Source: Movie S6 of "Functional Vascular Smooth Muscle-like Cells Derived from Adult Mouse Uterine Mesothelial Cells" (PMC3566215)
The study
The authors detach mesothelial cells, the outermost cell layer, from the uterine cords of adult OF1 mice with trypsin, culture them in a smooth muscle differentiation medium (serum, EGF, hydrocortisone), and test which molecular and functional properties the cells have afterwards.

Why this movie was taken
It is one of a set testing how the cultures behave when given vasoactive drugs, with or without receptor blockers. Cells cultured for 15 days in the medium were aggregated into spheroids (200-300 µm on average), then left 24 h to spread partially into multilayered cultures. Here they were preincubated with 1 µM BQ-123 (endothelin ETA receptor antagonist) plus 1 µM BQ-788 (ETB antagonist), then given 50 nM endothelin-1. Phase contrast, no fluorescent marker, single panel, working area at about 37 °C. By the methods, one image every 20 s for 20 min, with the agonist added after 5 min; the printed clock runs from 0 to 19 min. Scale bar 200 µm.

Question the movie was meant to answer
Does the culture change shape or move after endothelin-1 when both receptor types are blocked, and if so when and where?

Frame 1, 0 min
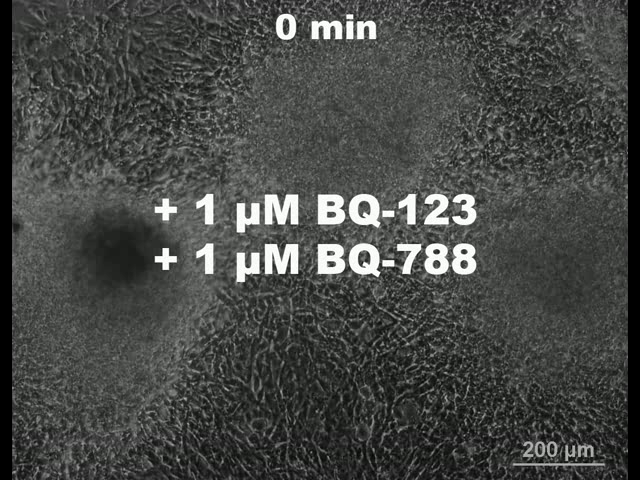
Mesothelial cells normally form a flat, non-contractile sheet over the uterus, but here they have spent 15 days in a smooth muscle differentiation medium, and the test is whether they now respond to a vasoconstrictor as muscle does. In vascular smooth muscle, endothelin-1 binds Gq-coupled ETA receptors, and in some vessels ETB as well. Calcium rises, and myosin light chain kinase, aided by RhoA/ROCK, activates myosin to pull on actin. If these cells have that machinery, force passed through cell contacts should draw the multilayer inward. BQ-123 and BQ-788 were given beforehand and are expected, though not seen, to occupy the two receptors, so this run asks whether any response to endothelin-1 needs them.

At 0 min the agonist is not yet due, and this is the baseline. The spheroids have partly spread and merged: one keeps a thick, light-blocking core, another a fainter one, and a third has flattened into a hazy mound. Between them, elongated cells lie packed in locally aligned streams without evident gaps, so tension could probably spread from one aggregate to the next. The cores and cell borders will serve as landmarks for contraction. A single frame cannot show resting tone, and phase contrast cannot confirm muscle proteins or receptors.

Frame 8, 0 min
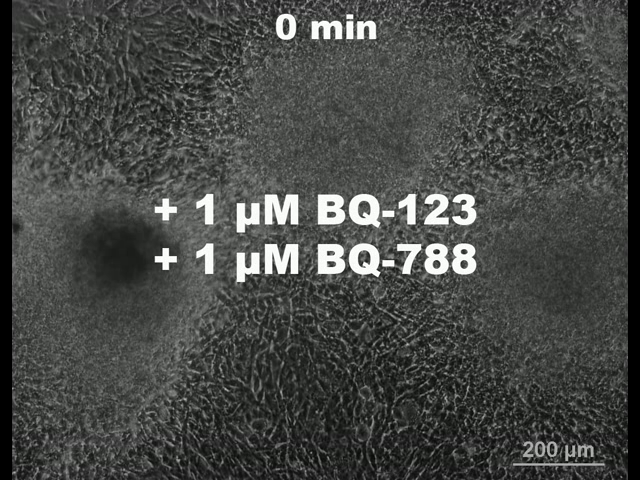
The culture is mechanically quiet: the dense core, the fainter aggregate and the elongated cells between them keep their relative positions and outlines while the clock still reads 0 min. Endothelin-1 is not due yet, so this says nothing about the block itself. It shows only that no sustained shortening crosses the multilayer in this brief interval of about 40 s; a twitch that relaxed between two images 20 s apart would not be caught.

Stillness need not mean the actomyosin is relaxed. The cells could hold steady tension against their neighbours and the substrate, and balanced forces would move nothing. Because the antagonists were added before recording, the frames also cannot show whether they altered resting tone.

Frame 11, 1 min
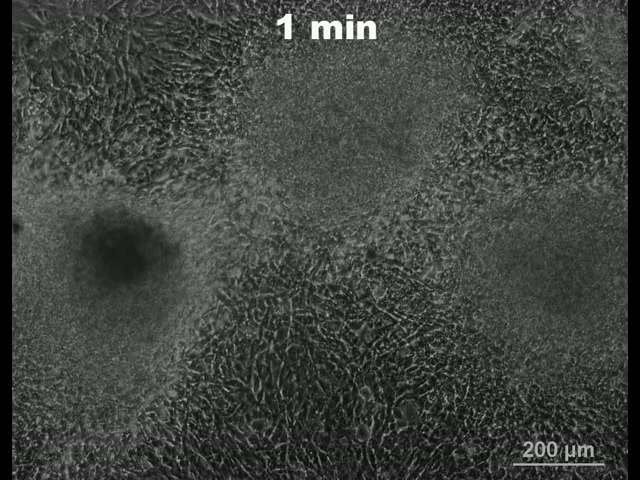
The multilayer is still at mechanical rest one minute into the baseline. The dense core, the fainter aggregate and individual elongated cells below the flattened mound keep their positions and outlines, so no shortening can be resolved without agonist. Any slow crawling or spreading of the cells is too small to see over this time.

The area between the aggregates, hidden until now by the drug label, shows the lower edge of the flattened mound grading into crowded, then more clearly outlined elongated cells, with no bare gap. This supports my first note's idea of a continuous sheet that could pass tension between aggregates, although phase contrast cannot show whether the cells are joined by adherens junctions. The cell borders here are sharp enough to reveal local pulling once endothelin-1 is added, expected near 5 min. The stillness so far says nothing about whether the receptor block works.

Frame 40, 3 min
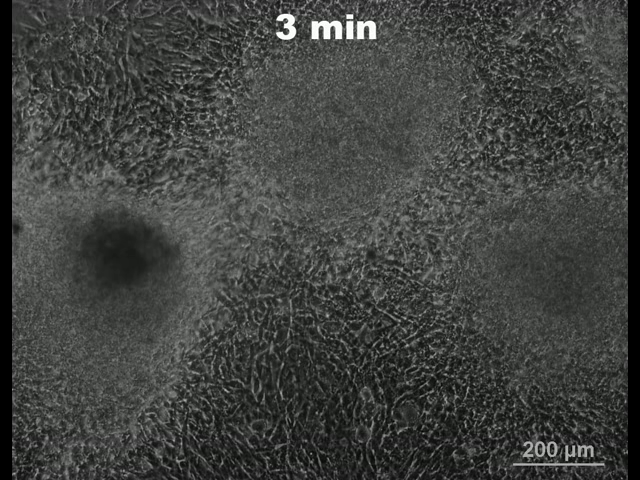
The multilayer remains at mechanical rest at 3 min, still before endothelin-1 is due. The dense core and the fainter aggregate keep their outlines. The crowded cells between the flattened mound and the fainter aggregate, where tension from both sides should meet, stay in register with their neighbours to within about a micrometre. One cell does change: at the junction of the core and the mound, a smooth oval outline about 25 µm long is developing a notch in its side. This may be a dividing cell beginning to pinch, a single-cell event that does not pull on its surroundings.

The longer baseline adds something: no rhythmic contraction on a scale of a minute or two, like that of myometrium, is visible so far. That would fit cells that wait for an agonist, as many vascular smooth muscle cells do, but also cells with little contractile machinery. Human peritoneal mesothelial cells in culture secrete endothelin-1 and carry both receptors [PMC8672058]. If these do too, the antagonists could be silencing self-stimulation, so this quiet may not match that of untreated cultures.

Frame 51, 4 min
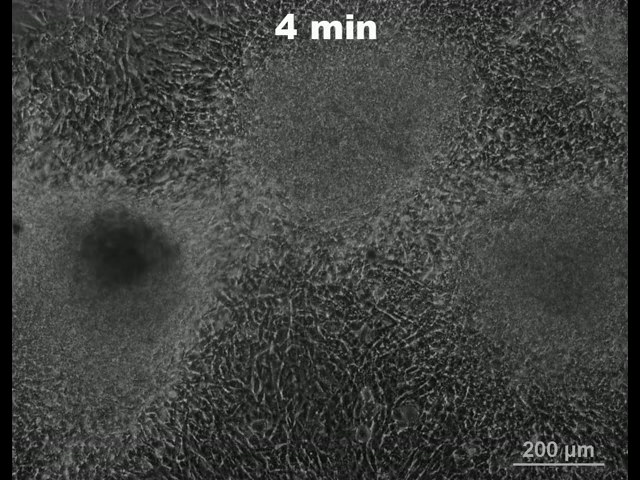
The multilayer is still at mechanical rest at 4 min, about a minute before endothelin-1 is due. The dense core keeps its outline, and the branching cell borders beside it stay in place relative to one another, with no progressive drift toward the core. The cells at this margin are therefore neither shortening measurably nor being dragged by the aggregate. Any imbalance between their pull and the hold of neighbours and substrate is too small to displace them by even a micrometre.

The notched cell at the junction of core and mound is now more clearly two-lobed, which makes cytokinesis its likely explanation; its neighbours do not move with it.

With an image only every 20 s, a twitch that relaxed within seconds could be missed, so the baseline excludes sustained or slow contraction better than brief twitches. That suits the coming test, because endothelin-1 typically evokes slow, long-lasting contraction in vascular smooth muscle. A steady inward movement after addition would stand out against this baseline, but continued stillness would need an unblocked culture for comparison.

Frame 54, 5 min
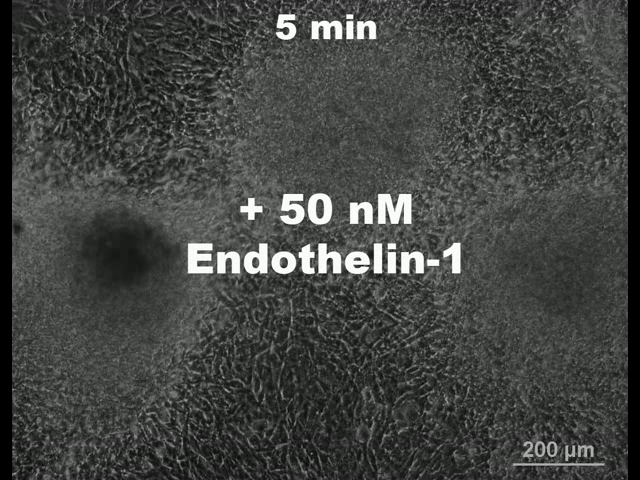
Endothelin-1 has now reached the culture, but the multilayer shows no contraction at the moment of addition. The outlined cells below the flattened mound keep their places, and the mound's margin and the fainter aggregate show no coherent inward pull. The dense core keeps its outline; the whole field is displaced by about a micrometre as one block, which is the dish being disturbed rather than cells shortening.

This is too early to judge the block. The peptide must mix and diffuse into the multilayer, and endothelin-1 contraction in vascular smooth muscle typically builds over minutes. Each antagonist is at 20 times the agonist concentration and was there first, but that ratio alone does not ensure full block, because endothelin-1 binds very tightly and almost irreversibly. In rat mesenteric arteries, 1 µM BQ-123 prevented contraction to endothelin-1 up to 8 nM [PMC2879375], well below the 50 nM used here. Some ETA or ETB signalling through Gq-calcium and RhoA therefore remains possible. The label hides the cells between the aggregates, where a local pull could go unseen.

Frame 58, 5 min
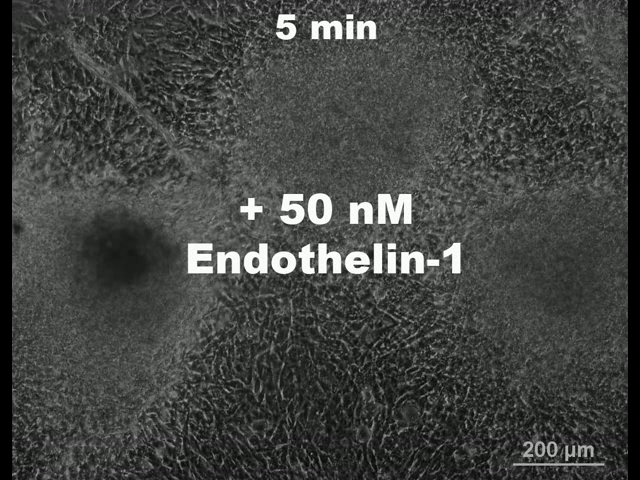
The multilayer still shows no coherent contraction just after endothelin-1 addition, although a pale strand now abruptly crosses the elongated cells between the dense core and the flattened mound. If those cells had shortened into a ridge, their neighbours should have been dragged toward it from both sides. Instead the cell borders flanking the strand, the dense core and the cells below the mound keep their places.

The strand is therefore more likely loose material, perhaps matrix or a detached sheet edge, washed over the culture as the drug was added. A fold or a narrow band of cells pulled taut cannot be excluded from one image: a fold should persist and gather in surrounding cells, whereas loose material should drift or vanish. Either way, the strand alone is not evidence that endothelin-1 has escaped the ETA/ETB block, and slow contraction would still have little time to develop.

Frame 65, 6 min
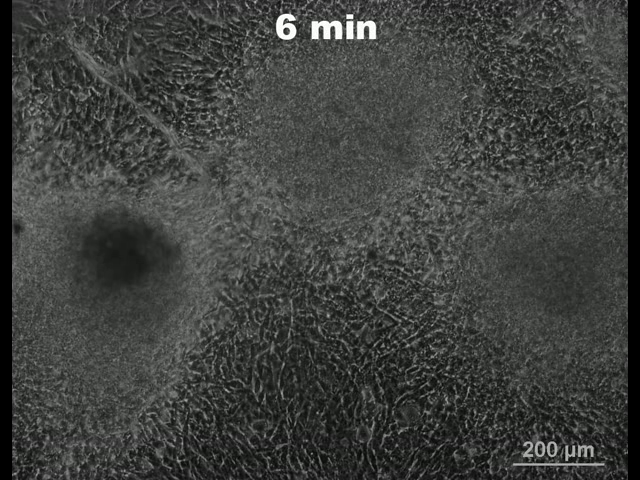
About a minute after endothelin-1, the multilayer still shows no coordinated contraction. The mound's margin, the fainter aggregate and the elongated cells below them hold their positions. With the label gone, the crowded cells between the aggregates still form a continuous sheet without tears or a gathered ridge, so no strong pull from either side has built up there. The dense core keeps the size and lobed outline it had before addition.

The pale strand persists but is not fixed: between 5 and 6 min it straightens, narrows and shifts sideways by about 3 to 7 µm near its lower end, where it reaches the junction of core and mound, and a faint side branch appears. The cells on both sides move less than a micrometre meanwhile. A fold in the cell sheet should carry its flanks with it, so the strand is more likely fibrous material lying over the cells and settling after the addition, perhaps matrix or a detached sheet edge.

The pinching cell at the core-mound junction now appears as two rounded bodies side by side, as expected if it was dividing. The quiet elsewhere is consistent with ETA/ETB block, but a slow response could still emerge.

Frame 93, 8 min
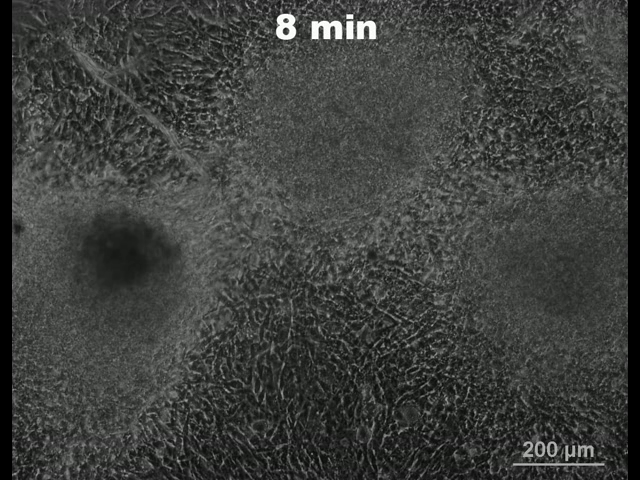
The multilayer stays mechanically quiet about three minutes after endothelin-1, when an unblocked response should be under way: in the companion culture given endothelin-1 alone, the cells that move most have already been drawn 3 µm or more toward the aggregate by this time. Here the elongated cells bordering the fainter aggregate keep their spacing, and the dense core and the mound's margin hold their places, with no net inward movement and local displacements below a micrometre.

This is what BQ-123 and BQ-788 would produce by keeping ETA and ETB from driving calcium and RhoA signals to myosin. The contracting companion makes weak machinery throughout these cultures unlikely, though it is a different dish. The block could still erode: endothelin-1 leaves ETA very slowly, whereas BQ-123 comes off readily [PMC2879375], so the agonist might gradually gain receptors.

The strand has shifted by another 3 µm at most and its side branch is now clear, but the flanking cells have not gathered, which favours overlying matrix or a lifted sheet edge over a tightening fold. Below the mound, one rounded cell has lost its smooth rim and broken into small granules. It may be blebbing and dying, or respreading; its neighbours stay put.

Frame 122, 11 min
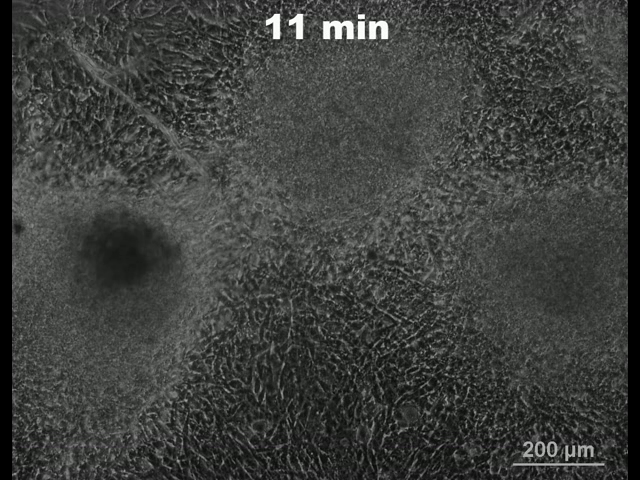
The multilayer remains mechanically quiet about six minutes after endothelin-1, with no delayed contraction emerging. The dense core keeps its lobed outline and distance from the surrounding cells, and the elongated cells between the aggregates neither shorten nor slide toward one another. If agonist were slowly displacing BQ-123 or BQ-788, a gradual, cumulative inward drift would be expected. None is visible, so the gradual loss of block I raised at 8 min has no support so far. In the companion culture given BQ-123 alone, by contrast, a slow inward pull has begun by now, so ETA block by itself does not keep such a culture still.

Too little ETA and ETB signalling to move the tissue would explain the quiet. Stillness does not exclude a small calcium rise, or extra tension held isometrically by the substrate, because phase contrast reports only displacement.

The pale strand stays along the same line during these minutes, and the cells beside it are not pulled in, so it still gives no sign of active tightening. Of the two bodies left by the pinching cell, one is starting to flatten and elongate, as daughter cells do after division.

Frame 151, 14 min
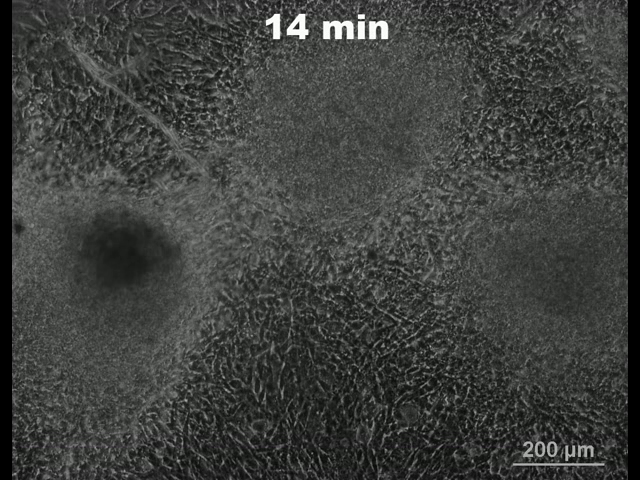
The multilayer is still mechanically quiet about nine minutes after endothelin-1. At the junction of the dense core and the flattened mound, where pull from both would meet, the branching cell borders keep their spacing. The strand looks slightly sharper and shifts by only about 2 µm near its lower end, and the cells beside it are not drawn in. The multilayer shows no general rounding or separation of cells that would point to injury as the reason for the lack of contraction. Nor does it slacken or spread, so any resting tension appears balanced throughout.

The exception at the junction is local: the two bodies left by the earlier pinching lose their round outlines and flatten into the sheet, which fits daughter cells respreading after division. It leaves the surrounding cells in place, so it is not a contractile response of the tissue.

This extends the fit with ETA/ETB block. Prior occupancy of the receptors and slow exchange within the multilayer probably help the antagonists hold, but the movie cannot measure either.

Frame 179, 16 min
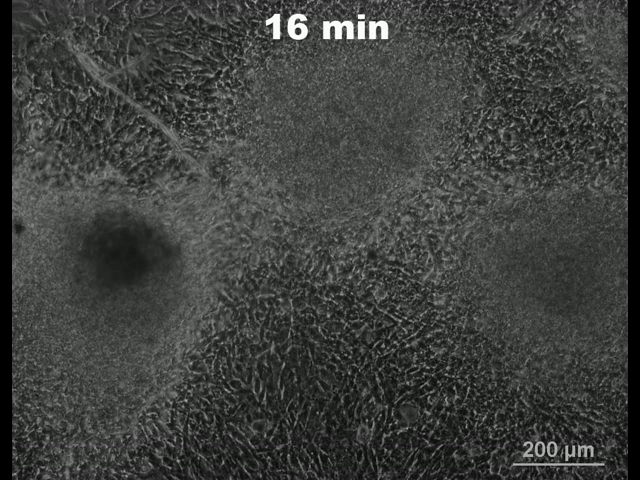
The multilayer is still not contracting about 11 minutes after endothelin-1. The dense core keeps its lobed outline, the cells on both sides of the anchored strand keep their spacing, and no brief pull and recovery can be resolved during these two minutes. Small changes in brightness at the core's edge do not carry neighbouring cells with them, so they give no evidence of shortening. Below the mound, one cell with a rounded outline is gaining a brighter rim and a granular interior without disturbing its neighbours.

The continued quiet argues against late shortening. In vascular smooth muscle, RhoA/ROCK can sustain force well after the first calcium rise, and here it could still raise tension without displacing anchored cells, so stillness does not show that this pathway is silent. Probably too little receptor signalling reaches myosin to overcome the hold of substrate and neighbours. Cells may also be clearing or degrading some of the peptide by now, although in the companion culture given endothelin-1 alone the inward pull is still growing at this stage, so the stimulus can last this long.

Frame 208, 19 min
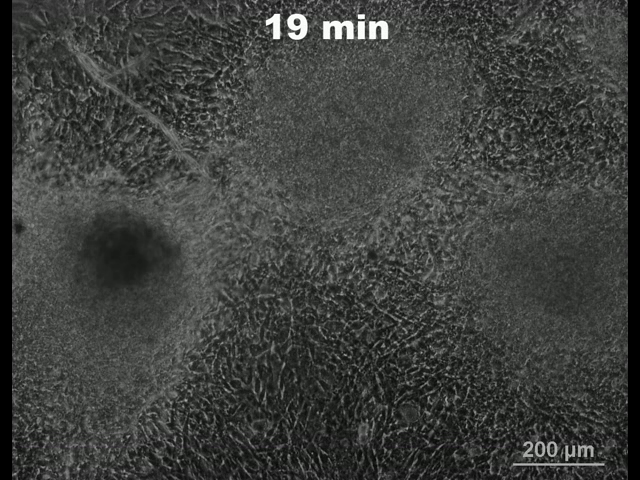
The multilayer approaches the end of the recording without contracting, about 14 minutes after endothelin-1. The elongated cells between the aggregates keep their positions, branching contacts and distance from the dense core's hazy margin, so neither a late pull nor collective crawling is resolved. One cell below the mound has changed since 16 min: its rounded outline has become two bright-rimmed lobes, one above the other. It is probably a second cell dividing, although a large bleb could look similar.

In the companion culture given endothelin-1 alone, half of the cells around the aggregate have been pulled in by 5 µm or more at this time; here there is no net inward movement. The run therefore fits ETA/ETB block holding receptor signalling below what is needed to move the tissue. A different agonist given to this same blocked dish would show that its own actomyosin still works. Because both antagonists are present, this run cannot say which receptor would carry a response.

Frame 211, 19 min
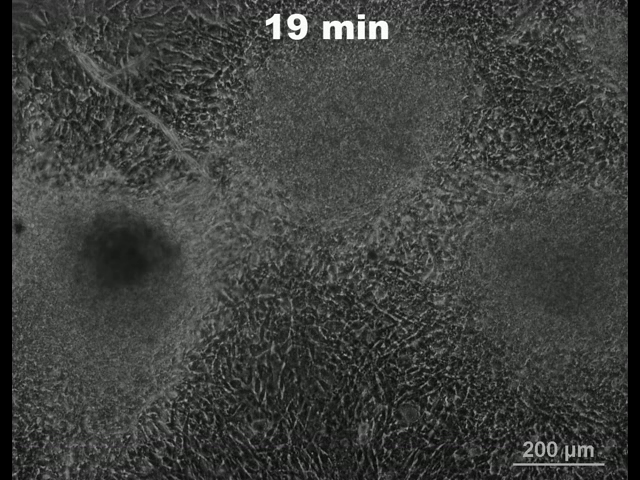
The multilayer does not visibly change in these last moments, with the clock still at 19 min. In the valley between the aggregates, the long branching borders, the elongated cells below them and the large rounded outline among them keep their shapes and spacing. No cell is seen shortening, crawling or being pulled toward the dense core or the mound.

So short an interval adds little to the test of the block, but it shows that the culture ends at mechanical rest rather than partway through a contraction. Any tension the cells hold is still balanced by their neighbours and the substrate. A response beginning after the recording cannot be excluded.

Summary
After 15 days in smooth muscle medium, these mesothelial cells form a continuous multilayer linking partly spread spheroids. If endothelin-1 acted on them as on vascular smooth muscle, ETA or ETB receptors would raise calcium and activate RhoA/ROCK, and myosin would pull the sheet inward. BQ-123 and BQ-788 are present to stop that first step.

From 0 to 4 min, before agonist, the dense core, fainter aggregate and flattened mound hold their places, with no sustained contraction. Within 20 s of the first image after endothelin-1 addition at 5 min, a pale fibrous strand appears across the elongated cells between core and mound. It straightens and shifts a few micrometres by 6 min, shows a clear side branch by 7 min, and then stays to the end, while the cells beside it move about a micrometre at most. The aggregates do not shrink or approach one another over the 14 min after addition. Single cells do change: one at the core-mound junction pinches into two rounded bodies between 3 and 6 min and then flattens, and others below the mound break up or become two-lobed. Isometric tension would be invisible.

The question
The blocked culture shows no coordinated contraction or migration after endothelin-1. Local displacements stay mostly below a micrometre through 19 min, with no inward direction. By the same measurement, cells around the aggregate in the companion culture given endothelin-1 alone begin to move inward within two to three minutes, and by 19 min half have moved 5 µm or more and a tenth more than 13 µm. BQ-788 alone leaves a similar pull (median about 4 µm). With BQ-123 alone the pull is later and smaller (about 2 µm). KCl, which bypasses the receptors, also draws a culture inward.

Stillness with both antagonists is therefore best explained by receptor block, with ETA probably carrying most of the response. ETB signalling, or incomplete ETA block, could explain what remains under BQ-123. These are single movies of different dishes with aggregates of different thickness, so the ranking is tentative, and no movie shows that this particular blocked dish could still contract.

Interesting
1. The strand appears at addition and moves without its flanking cells, so it probably lies over the sheet: matrix or a lifted edge disturbed by the added fluid. Confidence is moderate. Vehicle addition, focal stacks and staining for actin, collagen and fibronectin would test this.

2. A cell at the core-mound junction pinches in two, starting before endothelin-1, and its two products flatten by 14 to 16 min; a second cell becomes two-lobed between 16 and 19 min. Division is likely for the first and possible for the second. If so, some cells still proliferate in a culture meant to have matured into smooth muscle. A DNA dye during recording, with staining for Ki-67 and smooth muscle myosin, would show whether dividing cells are the less differentiated ones.

3. The spheroids have spread unequally: one retains a dense core while another is a low mound throughout. They may differ in starting size, cohesion or differentiation. The difference is clear, its cause a guess. Tracking spheroids of known size, then staining for cadherins and smooth muscle markers, would help.

